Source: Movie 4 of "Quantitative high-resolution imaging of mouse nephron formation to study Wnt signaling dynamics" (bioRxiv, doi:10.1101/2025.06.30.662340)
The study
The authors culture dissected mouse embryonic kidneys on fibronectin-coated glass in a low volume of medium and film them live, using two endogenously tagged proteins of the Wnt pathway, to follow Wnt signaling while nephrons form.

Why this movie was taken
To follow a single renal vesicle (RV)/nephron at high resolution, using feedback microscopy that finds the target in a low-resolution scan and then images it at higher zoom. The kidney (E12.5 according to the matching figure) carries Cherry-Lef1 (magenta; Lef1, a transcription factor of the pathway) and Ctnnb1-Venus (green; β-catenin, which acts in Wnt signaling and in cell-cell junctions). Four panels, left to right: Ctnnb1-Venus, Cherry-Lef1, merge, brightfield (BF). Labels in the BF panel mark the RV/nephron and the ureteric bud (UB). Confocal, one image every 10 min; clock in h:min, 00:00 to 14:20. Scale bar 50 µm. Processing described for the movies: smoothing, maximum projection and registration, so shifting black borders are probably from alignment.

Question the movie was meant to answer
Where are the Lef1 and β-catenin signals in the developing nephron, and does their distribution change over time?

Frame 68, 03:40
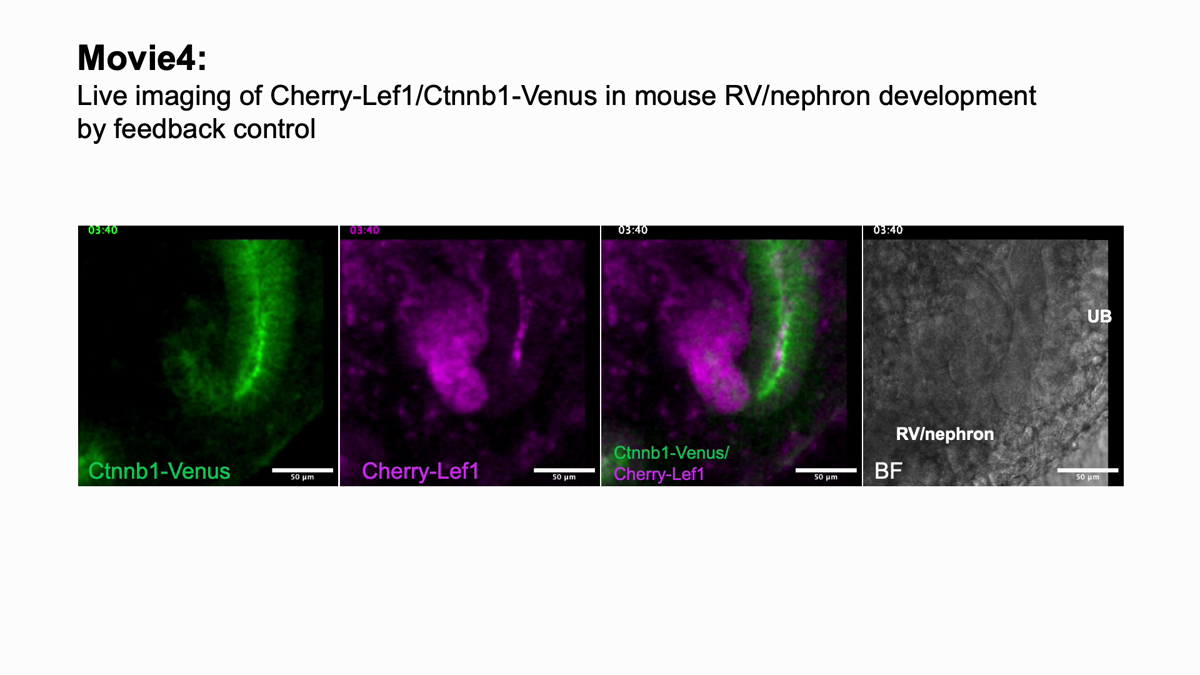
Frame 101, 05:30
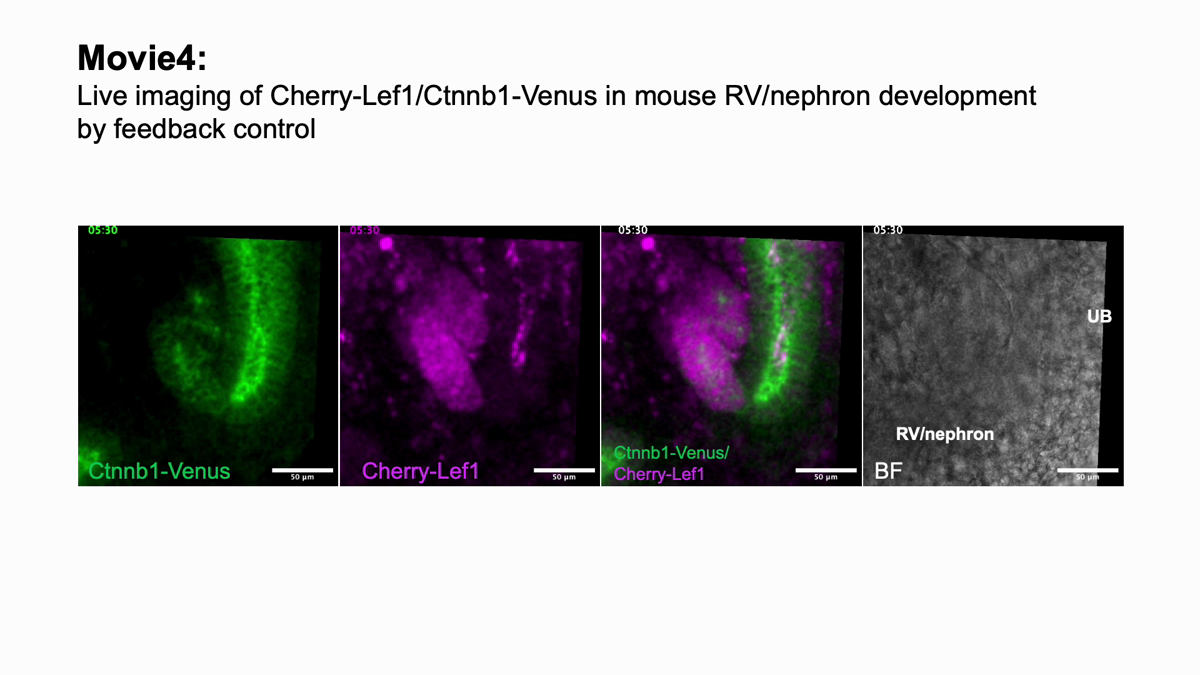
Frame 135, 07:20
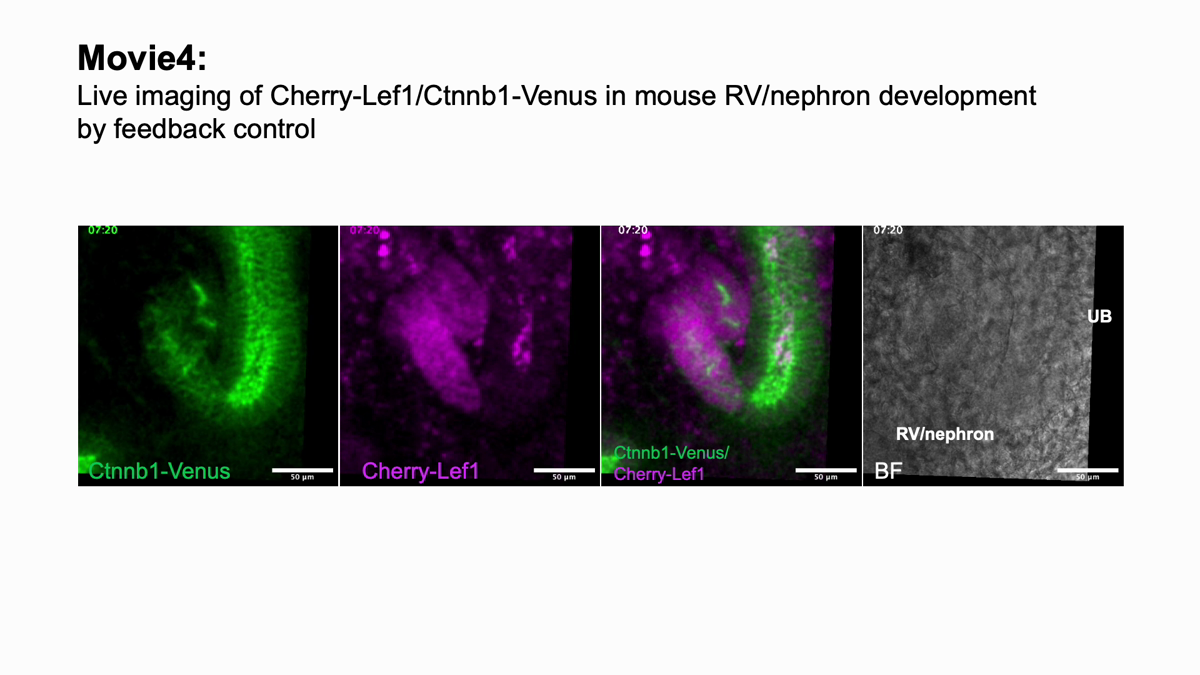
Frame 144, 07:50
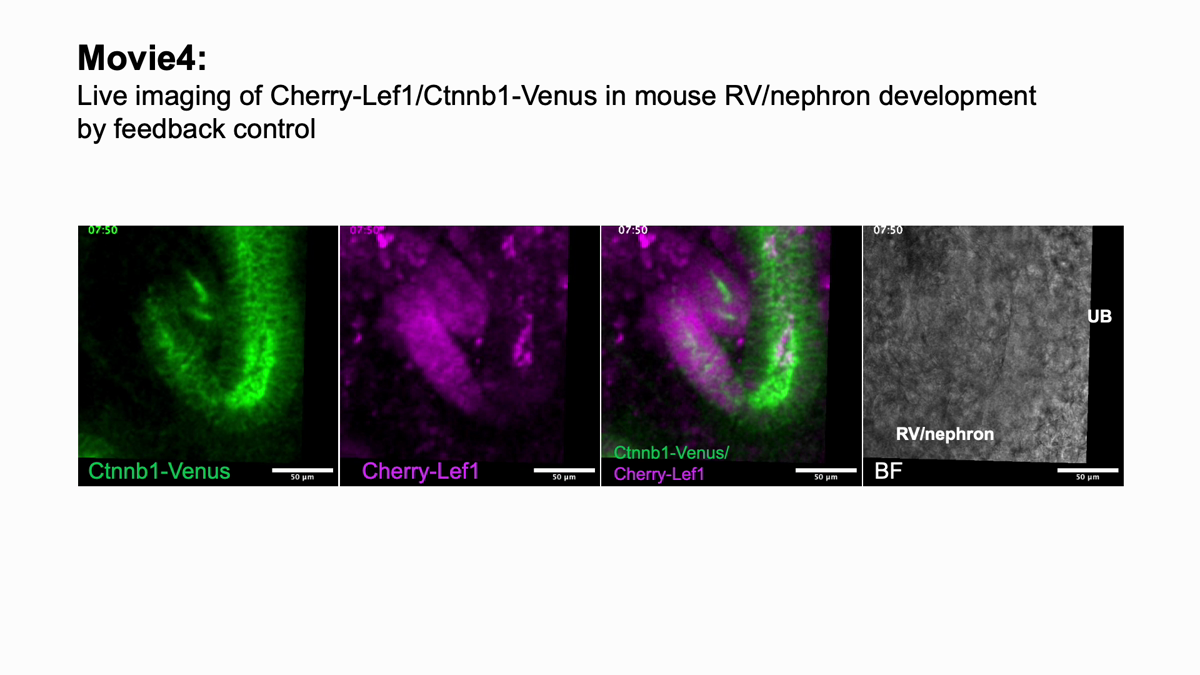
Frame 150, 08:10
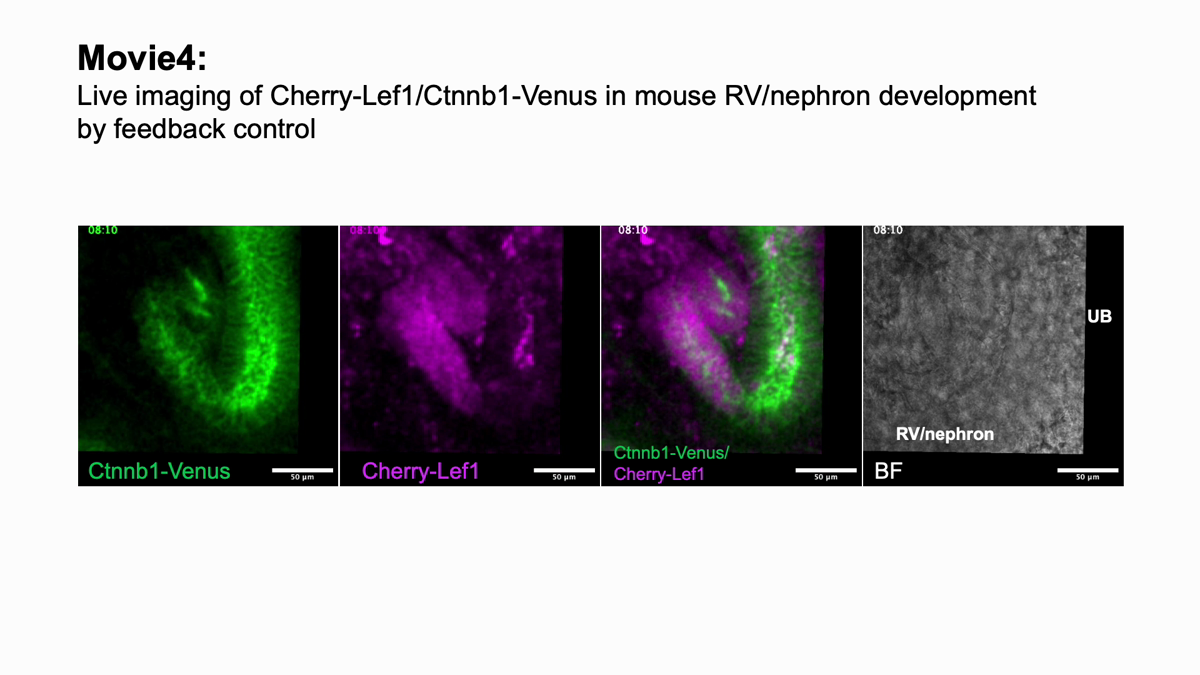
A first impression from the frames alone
Lef1 becomes lowest in the limb at the end nearest the presumed Wnt source. Seen: Lef1 in the UB-adjacent end falls from nearly the level of the peak to about half or less, while β-catenin in the same stretch brightens. Depth loss alone is therefore unlikely. Established in other work: a TCF/Lef reporter stays highest at the UB-joined end of the nephron. Inference: Lef1 abundance and pathway output may separate here. Cells about to connect may lower Lef1, swap to another TCF, or be replaced as Lef1-high cells stay behind at the bend.

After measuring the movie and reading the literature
Wnt factor Lef1 fades beside the ureteric bud
In the one nephron filmed closely, the Wnt transcription factor Lef1 drops by almost half at the end touching the ureteric bud while its peak moves to the bend, a shift the source paper itself reports and plots.

The tests that would settle the cause cannot be run here: there is no nuclear marker, cell track or Wnt-output reporter. The time shift itself did not repeat in my own reading of Movie 1 (0 of 2 nephrons, low zoom, hand-drawn lines).

A nephron begins as a vesicle pressed against the ureteric bud, the presumed source of Wnt9b. The first reader saw Lef1 become weakest in the limb at the end beside the bud and suggested that Lef1 level and Wnt output separate there.

In the one high-zoom nephron the observation is real. Over 87 time points Lef1 in the tip stretch fell from 142 to about 80 display units, mostly at 4-7 h, then stayed flat while the bend brightened to 210-220. The ratio fell from 0.96 to 0.29. The fall survives shifting the tip window, and signal over the Lef1-negative bud was steady, so bleaching or rescaling is unlikely. Two results weaken the reader's argument. Beta-catenin rose at the bend as much as at the tip, so it is a poor depth control. And the limb narrowed by about 30% in the same hours, which lowers the projected signal to an unknown degree, although the brightest decile still fell by about 40%.

Lengthening contributes. At 4-8 h tissue texture moved little near the tip and 6-8 um/h at 70 um, which carries Lef1-high cells away from the bud. The Lef1 edge moved faster than near-tip texture, which suggests loss of Lef1 or arrival of low-Lef1 cells, but the velocities are noisy and the edge is sensitive to thinning. I give a real per-cell fall even odds.

The finding is the paper's own. The abstract and Results say the gradient moves from distal to medial, and Fig. 3d-e plot this nephron. Three of three fixed nephrons peak medially. Fig. 2d shows the shift in 3 of 4 further nephrons; the fourth goes the other way, and all four already have a low distal end at 0 h. The fading of the tip over time is thus clear in one nephron only. The authors suggest short-range, transient Wnt9b and dilution by division.

The separation from Wnt output rests on an earlier reporter study in which signal is highest at the bud-joined end and Lef1 staining was said to follow it. That reporter is probably long-lived (general knowledge). In zebrafish, cells invading the Wnt-expressing tubule are already Wnt-low, so a simple fall in signalling would serve as well. What is left as new is small: the timing and the narrowing, in one nephron.

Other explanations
(1) Thinning of the limb, 0.4 as a major contributor. For: width falls by about 30% in the same hours; the paper calls the Lef1 domain conical with a narrow distal end. Against: the projection is by maximum, and crest and 90th percentile fall by 40-45%, so thinning alone is probably too little. Thickness in z is unknown.
(2) Carriage of Lef1-high cells by lengthening without any loss, 0.2. For: drift in a check and slanted kymograph streaks. Against: little drift near the tip.
(3) Depth or focus loss at the tip, 0.1. Against: UB red flat; fixed nephrons alike. The beta-catenin control is weak because it rises everywhere.
(4) TCF swap, or separation of Lef1 from Wnt output: untested.
(5) Short-range, transient Wnt9b and dilution by division: the authors' reading, untested.

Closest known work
Nearest: the source preprint (opened), same movie and same finding.
PMC4337611 (opened by keyword passages): TCF/Lef::H2B-GFP is highest at the UB-connected end; Lef1 staining is said to follow the gradient in S-shaped bodies. Differs: fixed Lef1; panel not viewed.
PMC6503981 (opened by keyword passages), zebrafish regeneration: cells invading the Wnt9-expressing tubule are Wnt-low, with a Wnt-high dome set back. Same geometry; differs in species, adult setting and marker.
PMC7924951 (opened by keyword passages): TCF7/LEF1 replace TCF7L1/TCF7L2 on enhancers in cultured progenitors; no segments.
PMC7228766 and PMC6828815 (opened by keyword passages): LEF1 marks pretubular aggregates; beta-catenin is ubiquitous in the S-shaped body.
PMC13370208 (opened): no match for Lef1 or connecting segment.
Left as new: only the two-phase timing, the simultaneous narrowing and the texture drift, in one nephron.

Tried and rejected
Bleaching or rescaling: rejected, UB red flat. Red saturation: rejected, 0.4%. Misplaced tip: rejected, fall kept at four offsets. Tip-specific beta-catenin rise as depth control: failed, the bend rises as much. Repeat in Movie 1: came out without a shift, 0 of 2. Thinning: found, about 30%, so kept as a rival. Pure carriage: texture matching recovered a known 3,2 px shift but is noisy, standard errors 0.7-4.8 um/h. Searches for LEF1 in the connecting segment: no direct hit.

